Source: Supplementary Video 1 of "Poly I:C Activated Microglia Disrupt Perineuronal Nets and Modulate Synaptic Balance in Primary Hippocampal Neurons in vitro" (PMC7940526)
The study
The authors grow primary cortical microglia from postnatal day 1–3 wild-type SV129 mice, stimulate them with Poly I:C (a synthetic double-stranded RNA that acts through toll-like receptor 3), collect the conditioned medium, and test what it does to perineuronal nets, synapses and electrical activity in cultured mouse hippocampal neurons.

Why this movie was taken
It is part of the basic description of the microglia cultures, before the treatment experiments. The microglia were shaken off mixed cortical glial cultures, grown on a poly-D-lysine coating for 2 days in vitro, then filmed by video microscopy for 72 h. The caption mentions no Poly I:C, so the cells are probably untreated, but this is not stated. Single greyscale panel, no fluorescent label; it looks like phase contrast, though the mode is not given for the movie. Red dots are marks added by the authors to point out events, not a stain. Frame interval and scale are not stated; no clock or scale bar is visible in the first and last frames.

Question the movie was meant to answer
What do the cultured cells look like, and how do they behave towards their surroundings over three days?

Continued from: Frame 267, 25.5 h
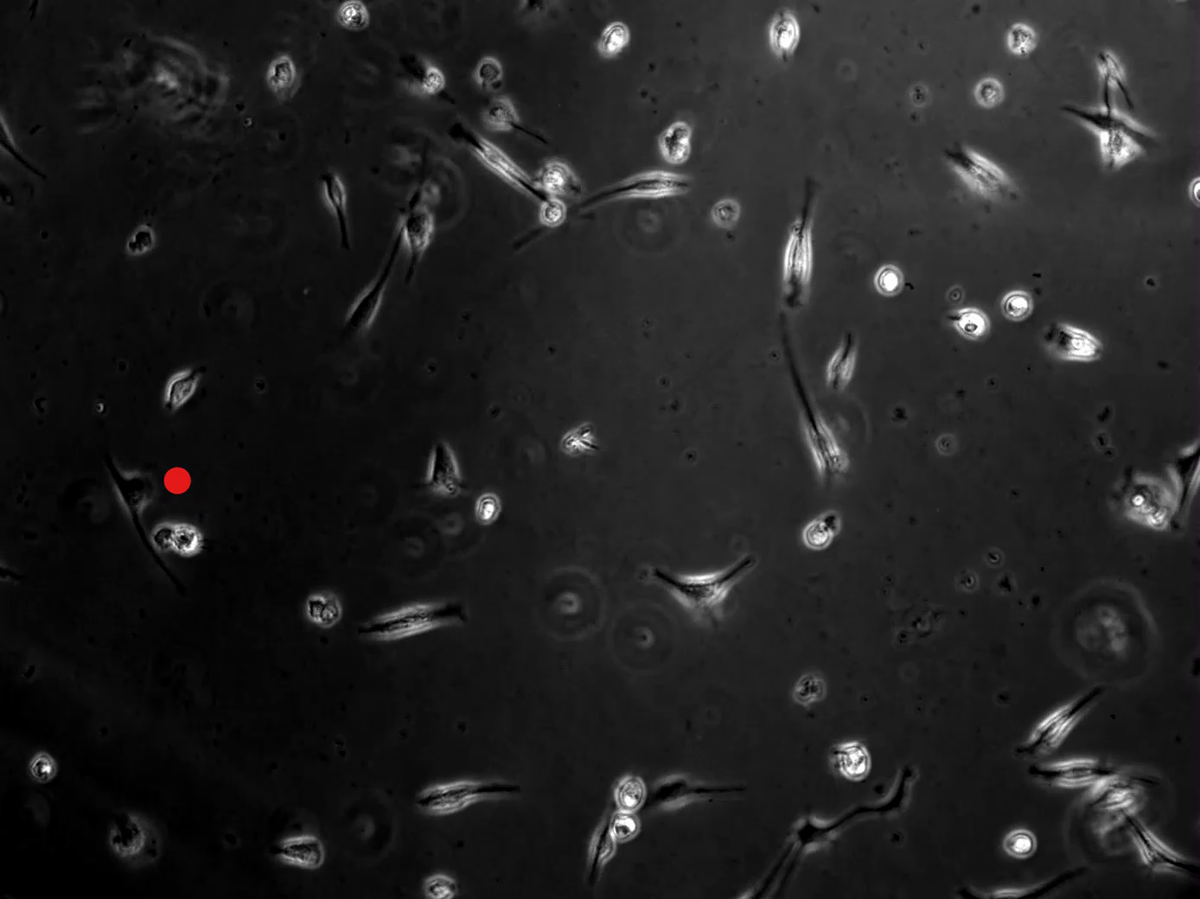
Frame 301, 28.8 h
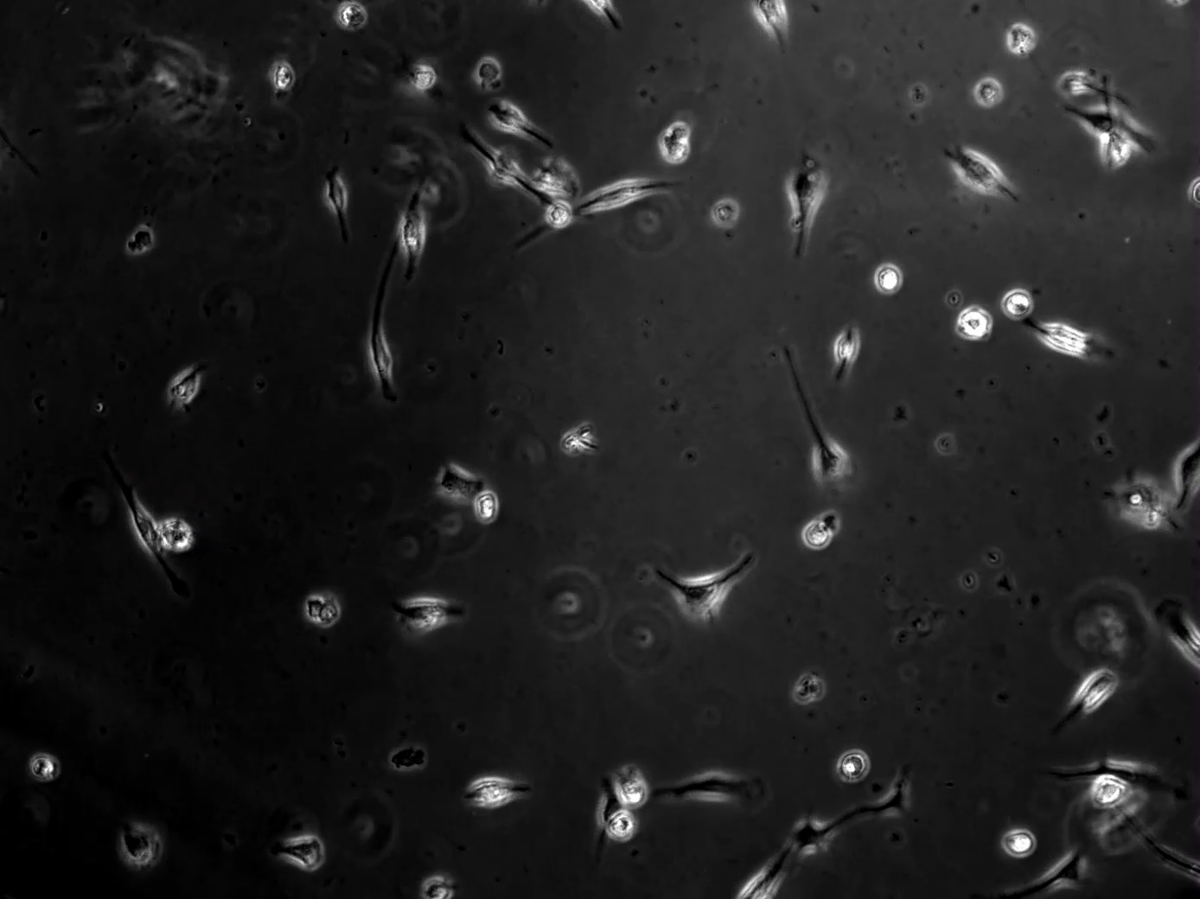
The presumed phagocyte behaves as the first did after uptake: it stops travelling and compacts. It stays bright and two-lobed until about 28.2 h, then appears as one round, granular cell by 28.8 h. That fits captured material being drawn into the body for phagolysosomal digestion, but is weaker evidence than before, because the neighbouring spindle cell shifts along its own process and overlaps the edge just as the lobes merge, and might hide one.

Elsewhere, a microglia crawls out of the upper cluster behind a rounded, bulb-like front, spinning out a long, thin tail while the front advances steadily. By 28.8 h the bulb has flattened into a spindle. Another long-tailed cell shows the opposite balance: its front stalls short of an intact round body while its tail slowly shortens, probably because myosin II contraction outlasts weak protrusion.

The triangular cell edges up against a bright round neighbour, which remains distinct, so this is contact only. At the upper edge, two round cells elongate and move toward the field boundary.

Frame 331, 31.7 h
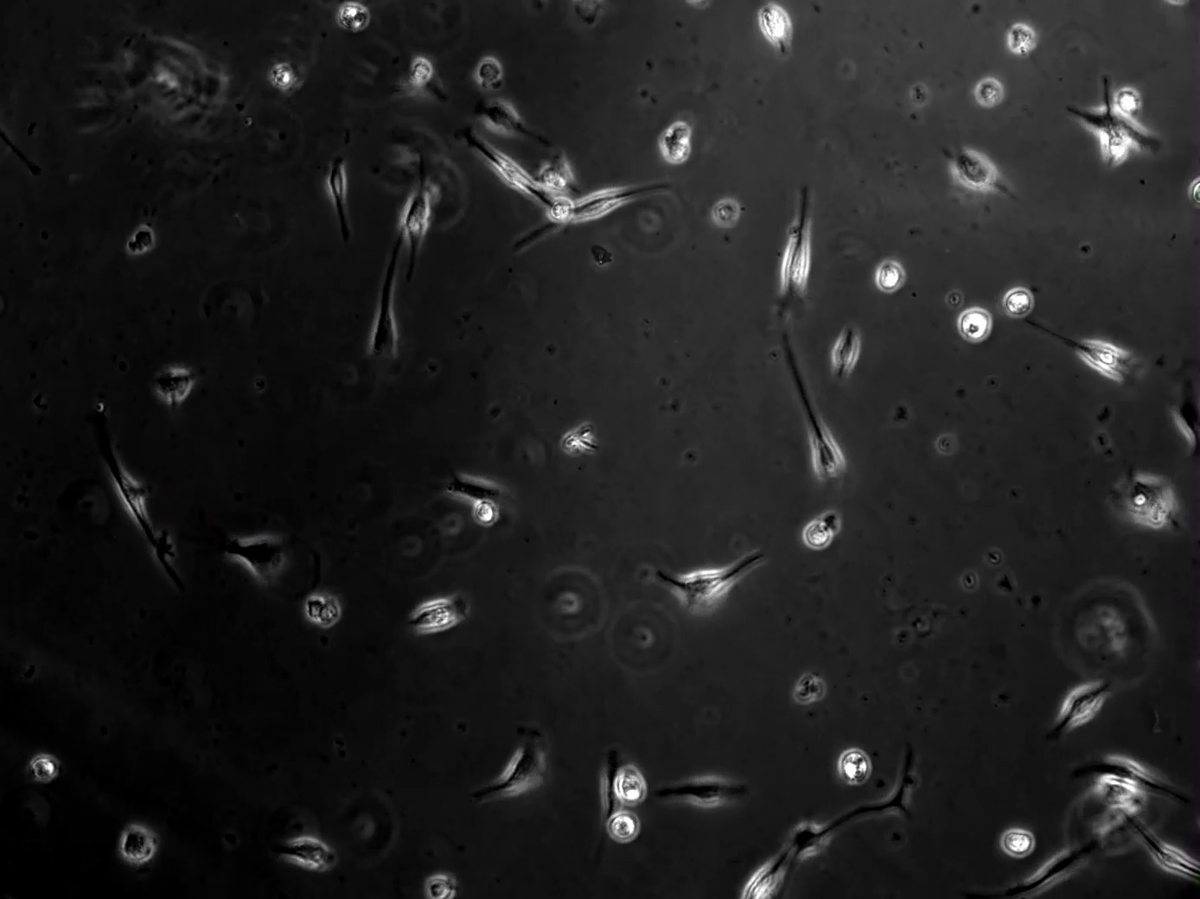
The presumed second phagocyte ends its pause and crawls again. The round, granular cell beside the left-hand spindle flattens abruptly between 29.8 and 30.2 h, opens a broad, thin front, stays linked to the spindle by a short arm, then parts from it and moves off by 31.7 h. No round, refractile body is left behind, which supports uptake over hiding or pushing. A small, dark, spiky tuft does remain on the spindle's process where the two were joined. It could be membrane torn from the departing arm, a side branch of the spindle or an uneaten scrap, so complete uptake is not proven. Rounding after contact was reversible here too, neither death nor division; renewed Rac/Arp2/3 protrusion probably drives the spreading.

In the upper right, one microglia first extends a process, then moves its body into it, leaving its old end as a tail. Another leaves a round cell, stretching a thin tail still anchored beside it. The stalled long-tailed cell no longer shortens.

A dark clump drifts steadily along the lower edge, passing several microglia without capture, so brief contact with debris is not enough for uptake.

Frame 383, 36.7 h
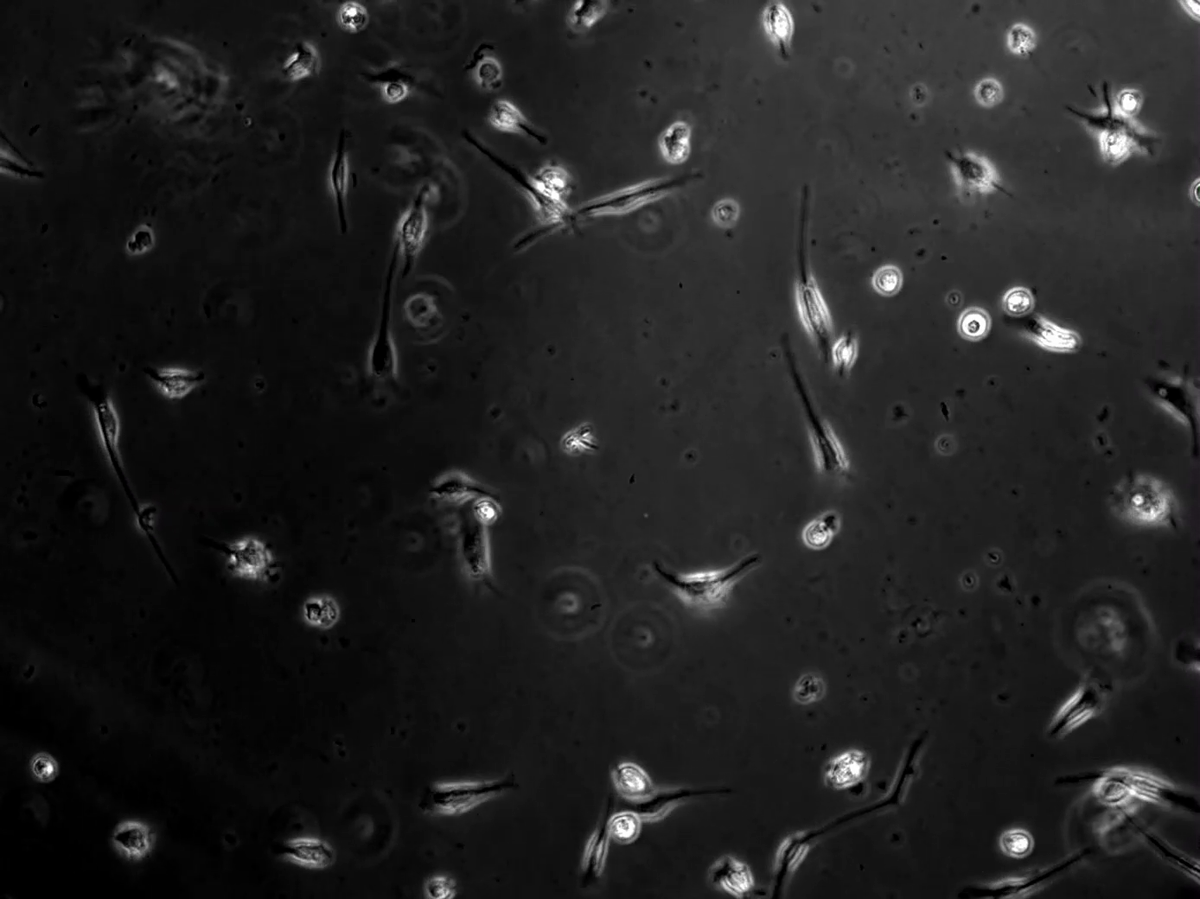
A stretched microglia loses its tug-of-war at the front instead of the rear. The cell anchored beside a round body in the upper right gains only a little ground to about 35.0 h. By 35.8 h its front is narrow and rounded, and by 36.7 h the body has sprung back along its tail to sit beside the anchor. Probably protrusion and front adhesions failed while the rear held, so stored tension and myosin II contraction pulled the body home, the reverse of the earlier stick-slip release.

The presumed second phagocyte reaches a round cell by 32.5 h, then withdraws and is compact and granular again by 36.7 h. This is the same granular round cell it brushed past at about 22 h, before its presumed meal. The target was spared both before and after that meal, so a full phagocyte alone does not explain it; it may lack suitable surface signals.

Near the centre, a spindle flattens, turns and crawls up to the round body already touched by another microglia; that body remains distinct. At the upper edge, two compact cells spread.

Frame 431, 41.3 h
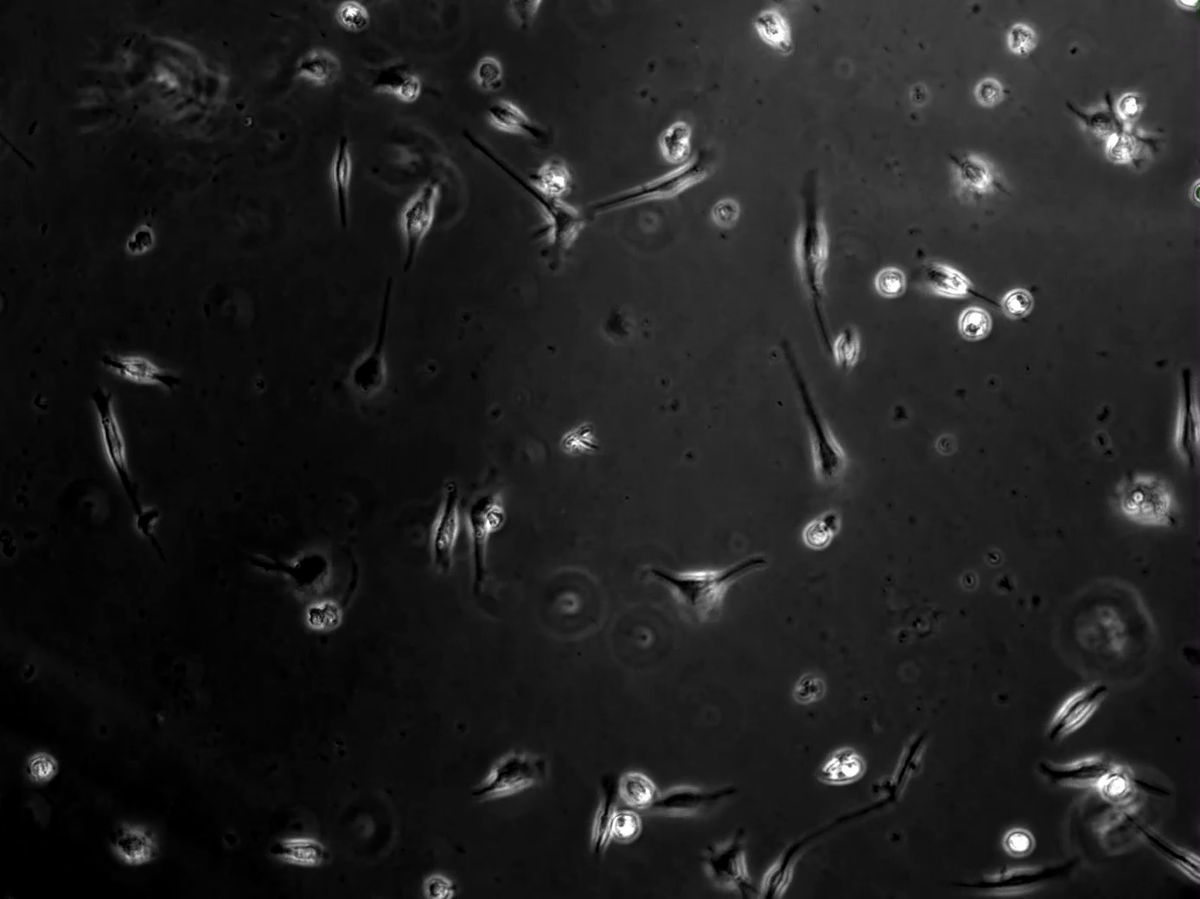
The microglia that had sprung back to its anchor in the upper right now repolarises and leaves in the opposite direction. It packs against the round body by 37.4 h, overlaps it at 38.2 h, then emerges between two round bodies from 39.0 h and elongates toward a third, its tail still touching the first. Probably the failed front was replaced by new Rac/Arp2/3 protrusion on the anchor side. All three bodies remain intact, another case where overlap mimics uptake.

To its left, a long spindle shifts its body steadily into its upper process, leaving the lower one as a tail. Myosin II contraction probably helps carry the nucleus and cell body forward.

The presumed second phagocyte stays compact to 39.7 h, then flattens quickly, spreads a thin sheet and reaches the round cell it had left. That target is still distinct.

Near the centre, two microglia exchange a round body. Its long-standing partner pulls its process off from 37.1 h, turns and lies parallel to the visitor by 41.3 h. The visitor stays, and from 40.3 h the body overlaps it and looks dimmer, but uptake is not shown.

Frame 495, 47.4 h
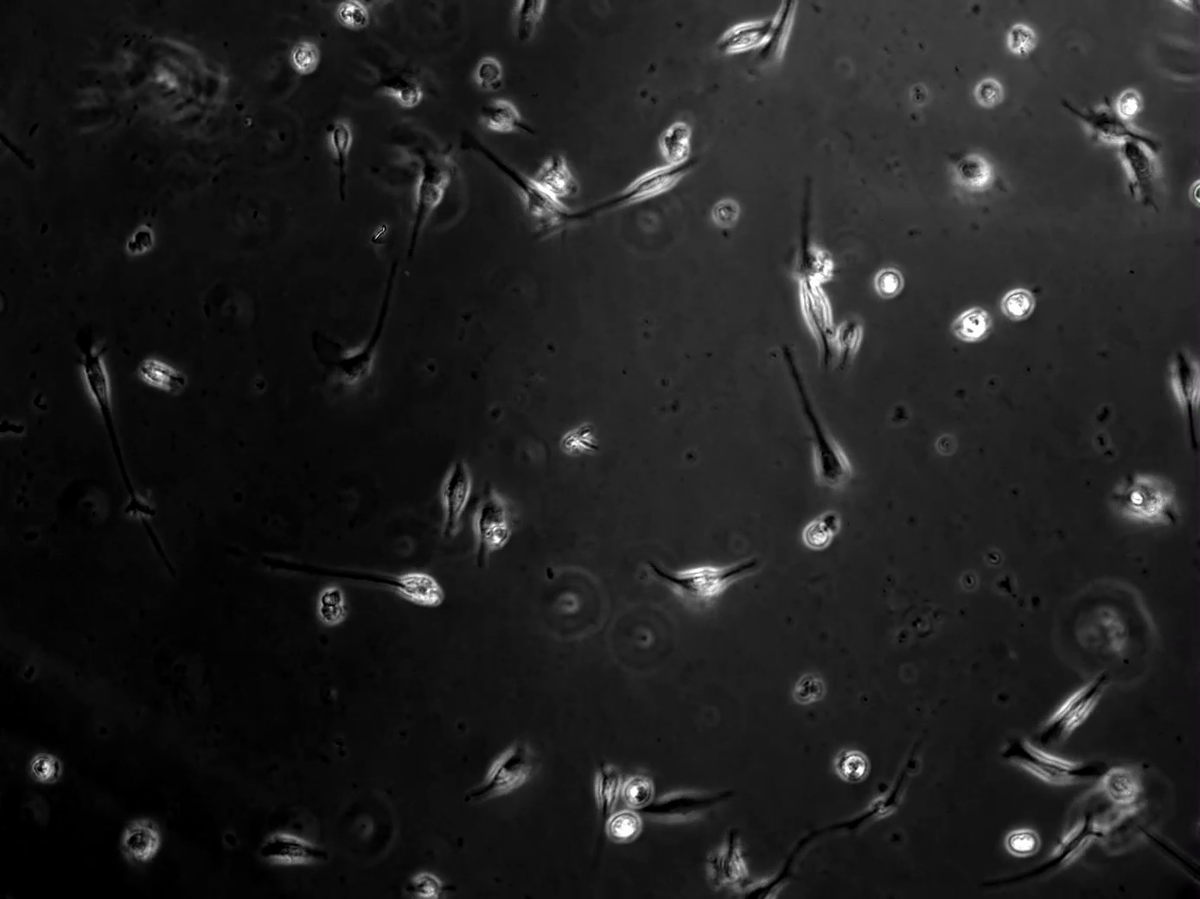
The presumed second phagocyte leaves its round target intact again and shows that front loss can reset migration. It crawls away behind a thin fan while its tail tip holds, so it stretches. By 44.4 h the fan reaches the long process of the spindle carrying a round body. It is not stopped there: the fan moves on past the process for about another hour, shrinks by 45.5 h and is gone by 45.9 h, leaving a bright teardrop that slides back along its anchored tail. Rac/Arp2/3 protrusion probably failed while myosin II tension persisted. The delay makes contact a weak explanation; overstretching is as likely.

The upper-right microglia keeps its direction, crossing the third round body without eating it and overlapping a long spindle. That spindle moves its body into its lower process, mostly as the visitor arrives, undoing its earlier upward shift.

A microglia in the upper cluster sends an arm downward, moves cytoplasm into it until 44.4 h, then withdraws it by 46.4 h, a failed attempt to repolarise.

The round body on the central spindle now overlaps its shortened host more but remains visible, so uptake is unresolved.

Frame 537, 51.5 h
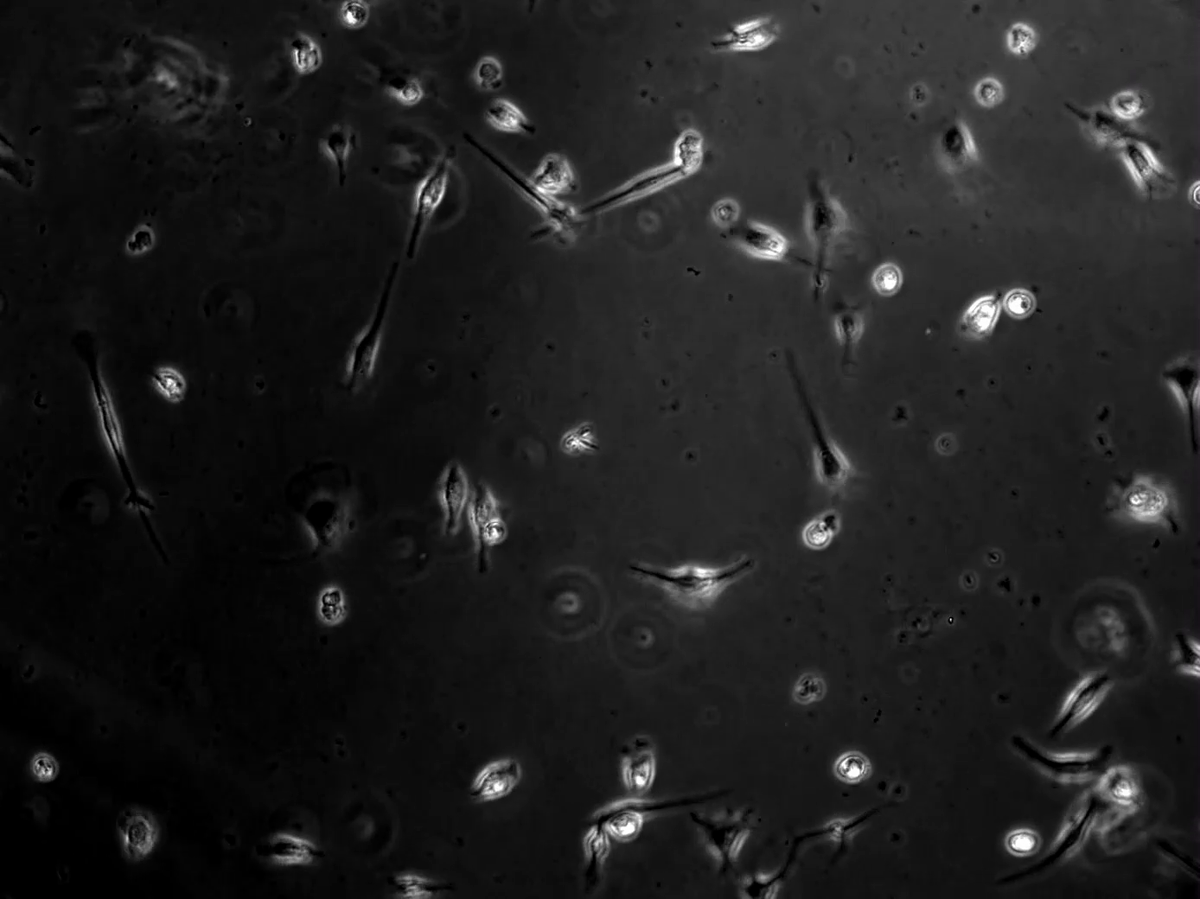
The presumed second phagocyte recovers from its lost front by building a new one across its old axis. Its teardrop body slides back along the tail to about 49.4 h, touching the round target again, then opens a thin sheet sideways and flattens away from it by 51.5 h. The target remains intact. The new Rac/Arp2/3 front probably formed once tension along the tail had relaxed, so retraction can end in a turn.

The upper-right visitor crosses the long spindle. Its thin front emerges on the far side by 48.8 h and the body follows, trailing a tail that still reaches back. Meanwhile the spindle moves its body up again, its third shift. Contact may bias this shuttling, but it had also shifted before the visitor arrived.

Farther right, one of the two round bodies that the visitor had squeezed between spreads from 49.0 h and becomes a tapered cell lying against the other. This spared "target" was a living cell, so round bodies in this culture are not all corpses and their sparing needs no special explanation.

The central spindle lengthens again and its round body stands out clearly, which argues against completed uptake there.

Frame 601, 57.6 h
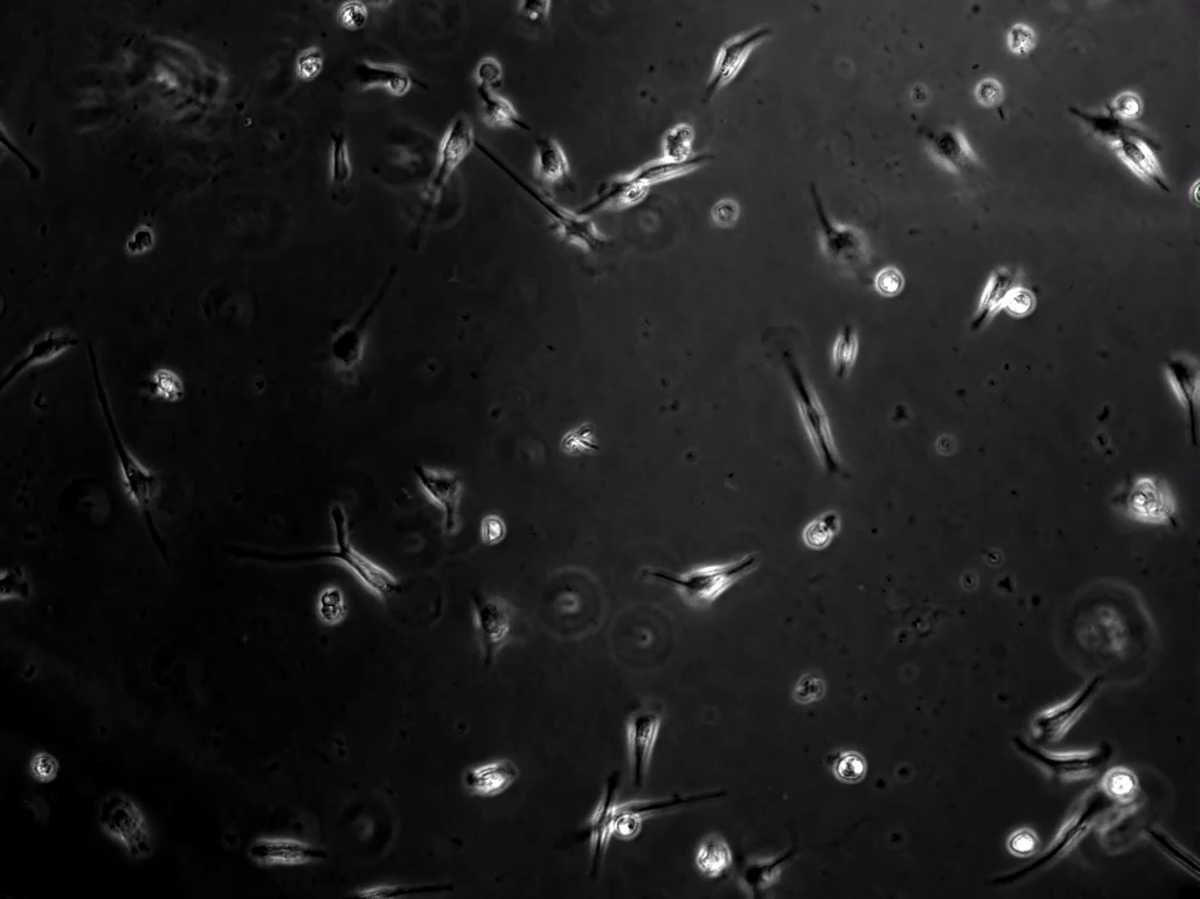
The presumed second phagocyte reverses by growing a new arm from the bend in its old tail. Its sheet collapses and it is compact and bright by 53.5 h, still trailing the tail, which bends aside near the old round target. At 54.0 h a thin second arm leaves that bend on the opposite side, so the cell has three arms of different origin: failed front, old tail and new arm. The body slides down to the junction by 56.1 h. The new arm opens a thin fan by 56.8 h, most of the body lies in it by 57.6 h, and the former front shortens. Probably Rac/Arp2/3 activity settled in the new arm and myosin II drew in the rest. The target, beside the junction, stays intact.

The central spindle crawls away from 53.2 h, leaving its round body behind, which settles the earlier question: no uptake. The upper-right visitor likewise overlaps another round body, separates by 55.6 h and slides onto a neighbour's process. Its former partner, the long spindle, shifts down again and broadens toward a different round body.

The stalled long-tailed cell finally moves its body back into its tail, becoming bipolar.

